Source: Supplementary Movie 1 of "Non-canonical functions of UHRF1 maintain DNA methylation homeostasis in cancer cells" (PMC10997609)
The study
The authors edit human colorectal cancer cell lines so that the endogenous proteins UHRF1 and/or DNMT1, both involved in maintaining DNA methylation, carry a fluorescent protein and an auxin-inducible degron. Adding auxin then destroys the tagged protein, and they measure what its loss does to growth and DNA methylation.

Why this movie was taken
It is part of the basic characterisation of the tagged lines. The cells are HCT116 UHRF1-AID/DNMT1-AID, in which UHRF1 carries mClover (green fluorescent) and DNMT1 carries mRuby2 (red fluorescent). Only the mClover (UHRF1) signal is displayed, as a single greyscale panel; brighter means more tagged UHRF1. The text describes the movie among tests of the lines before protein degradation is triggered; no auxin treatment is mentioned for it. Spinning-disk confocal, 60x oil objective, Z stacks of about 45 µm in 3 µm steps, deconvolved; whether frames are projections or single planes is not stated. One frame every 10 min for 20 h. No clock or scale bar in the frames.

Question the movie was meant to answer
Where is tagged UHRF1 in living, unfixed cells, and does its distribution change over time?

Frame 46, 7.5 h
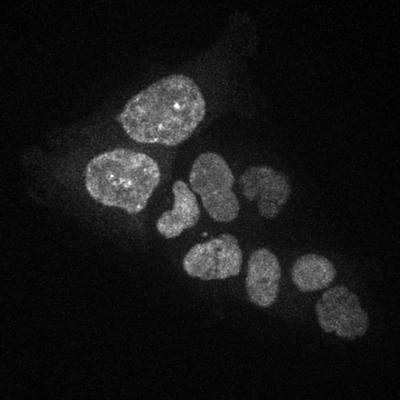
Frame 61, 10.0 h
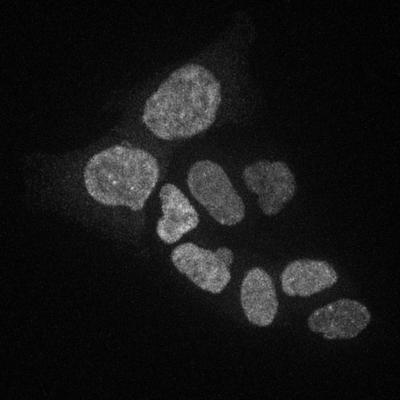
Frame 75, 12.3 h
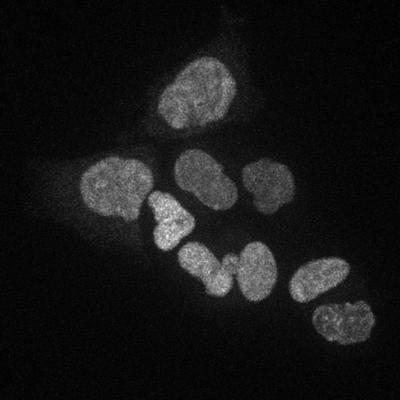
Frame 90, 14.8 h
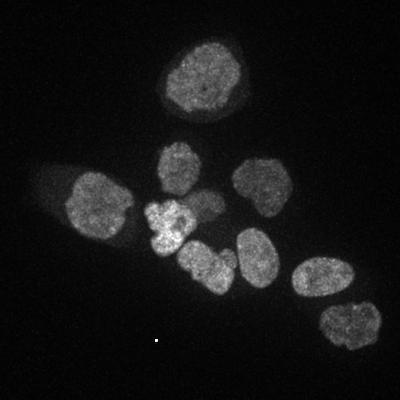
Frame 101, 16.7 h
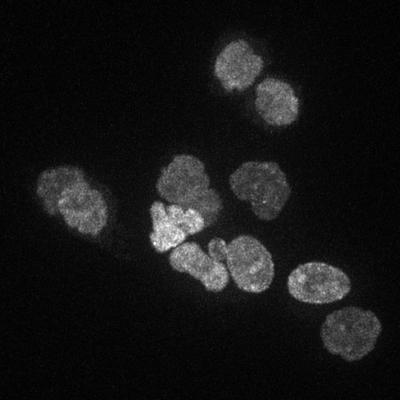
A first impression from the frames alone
UHRF1 reloads abruptly onto anaphase chromosomes before the cell has divided. Frames: UHRF1 spreads through each rounded cell at envelope breakdown. It is then strongly concentrated on chromosome masses inside a still-undivided cell at 6.5, 15.8 and 16.0 h, and probably at 14.2 h. The notes measured a rise of about 1.6- to 1.8-fold in one 10-minute step, with DNMT1 still diffuse at 6.5 h. Knowledge: import-dependent filling needs a re-formed envelope. Inference: a switch in chromatin affinity at mitotic exit, perhaps dephosphorylation of UHRF1 or loss of H3S10 phosphorylation beside H3K9me, reloads it before DNMT1 and could re-mark heterochromatin in the newborn cell. Compaction and focus may account for part of the rise.

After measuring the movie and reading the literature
UHRF1 snaps back onto chromosomes during anaphase
In 4 of 4 dividing cells in one film, the DNA-methylation protein UHRF1, mostly spread through the cell in metaphase, became 2.4 to 3.6 times more concentrated on the chromosomes (relative to the surrounding cytoplasm) within a single 10-minute frame at anaphase, while the cytoplasm was still full of it; the cause was not tested.

The deciding tests cannot be run on these files: there is no DNA or histone channel, no import marker, no perturbation, and only 10-minute sampling. What can be measured is this.

When a cell enters mitosis its envelope breaks and many chromatin proteins spread into the cytoplasm. In 4 of 4 divisions tagged UHRF1 does so, keeping modest enrichment on chromosomes (1.5-1.9 times cytoplasm in the last metaphase frame), and in the first anaphase frame brightens sharply there. Raw brightness rises 1.6-1.8-fold, as the reader noted; contrast over cytoplasm rises 2.4-3.6-fold; integrated excess rises 1.5-2.6-fold. Two masses in an undivided cell are clear in 3 of 4 and inferred in B.

Is it only compaction, angle or focus? Partly, perhaps: chromatin area shrinks in B, C and D. Cell A is the clean case, edge-on before and after with unchanged area, and its integrated excess still rises 2.6-fold. Contrast had also begun to rise earlier in A, C and D, so the change is not purely a single step. Two neighbour patches rose at D's step too, though D's own cytoplasm and the field mean did not.

Is it import? In 4 of 4 cells the cytoplasm is still at 85-100% of its metaphase level when the chromosomes are already bright. In one daughter of A, the only one followed, UHRF1 peaks at 162 in that frame, then the cytoplasm drains from 39 to 16 over about 50 minutes as the nucleus expands. DNMT1 there rises only 1.3-fold at the step and gains slowly afterwards. DNMT1 is too dim in B-D to judge. Against me, B-D show almost no cytoplasmic fall to balance the gain. I infer fast rebinding followed by slow import, at about 65%; an early UHRF1-selective import component remains possible.

The cause is untested. Repo-Man:PP1 is the nearest opened precedent: it moves abruptly to chromatin at anaphase onset and strips mitotic phosphates from H3. A CDK1-controlled change in UHRF1 is equally compatible. The H3S10ph idea is less secure, since I recall but could not open a report that UHRF1 tolerates that mark. Heterochromatin re-marking is speculation.

In the source paper I looked at text, Methods, Fig. 1, Supplementary Fig. 1, the supplement, the review file and all three movies; none describes mitotic UHRF1. The other movies are the same field, so there is no independent repeat. Other opened work covers UHRF1 degradation at mitotic exit and DNMT1 on metaphase chromosomes. Verdict: a real observation, 4 of 4 in one field; probably increased binding; a new case of a known kind, with key older UHRF1 papers unread.

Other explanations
1) Early import into re-forming nuclei (about 17%). For: one 10-min step can span anaphase onset to early envelope assembly; cytoplasm does clear later; UHRF1 and DNMT1 may be imported at different rates. Against: cytoplasm still 85-100% of metaphase level in 4 of 4; masses compact; UHRF1 peak precedes most clearing (1 cell followed).
2) Compaction, viewing angle or focus alone (about 15%). For: no DNA channel; frame type unstated; chromatin area shrinks in 3 of 4; integrated excess rises only 1.5-1.6x in C and D; overlap of masses may inflate B and C. Against: A has constant area and 2.6x more integrated excess; integrated excess rises in 4 of 4; overlapping outlines late in the film suggest a projection; 2.4-3.6x compaction exceeds what is expected (established knowledge). Very likely supplies part of the rise in B-D.
3) Display rescaling, saturation, new synthesis (about 3%). Against: steady field mean, almost no saturation, cytoplasm of the same cells does not rise. For: two neighbour patches rose 1.3-1.4x at 96->97.
4) APC/C-Cdh1 destruction of UHRF1 at mitotic exit lowers total signal and cannot create the jump.

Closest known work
Nearest opened: PMC3480639, Repo-Man 'relocalizes abruptly to the chromatin at anaphase onset' under CDK control, its PP1 strips H3 phosphates, HP1alpha accumulates during mitotic exit. Same: abrupt anaphase loading. Different: other proteins. New here: the same kind of timing seen for endogenously tagged UHRF1, 4 of 4 cells, one field.
PMC7758050 (opened by keyword): UHRF1 degraded by APC/C-Cdh1 at mitotic exit; same protein and window, amount by blot, not loading.
PMC7431861 (opened by keyword): DNMT1/3a/3b enriched on native metaphase-arrested ES chromosomes; no UHRF1 passage returned, no anaphase step.
PMC3307489 (opened by keyword): DNMT1/UHRF1 complexes mainly in S phase, arrested cells.
PMC7430637 (opened by keyword): UHRF1 allostery; its references cite Ma et al. 2012 (PMC3323953, not opened) on M-phase UHRF1 phosphorylation, USP7 binding and stability.
PMC6360023 (opened by keyword): review, no mitotic-localisation passage returned.
PMC10113154 (abstract only): H3K9 methyltransferases retained on mitotic chromosomes.
PMC3492551 (attempted, unavailable), recalled as Rothbart 2012, UHRF1 and H3K9me3 through mitosis: unverified and the main novelty risk.

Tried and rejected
Automatic segmentation failed where neighbours entered the disk and gave empty anaphase masks; replaced by hand-placed disks with Otsu thresholds, masks checked by eye. Whole-cell bound fractions dropped because the projection type is unknown. DNMT1 rejected as a DNA reference. Fixed neighbour patches are poor controls after frame 84 because nuclei move and patch texture varies. Not run: daughter time courses for B-D; H2B normalisation and import timing cannot be run. Ten literature searches found no paper on UHRF1 reloading at anaphase; weak evidence of absence.

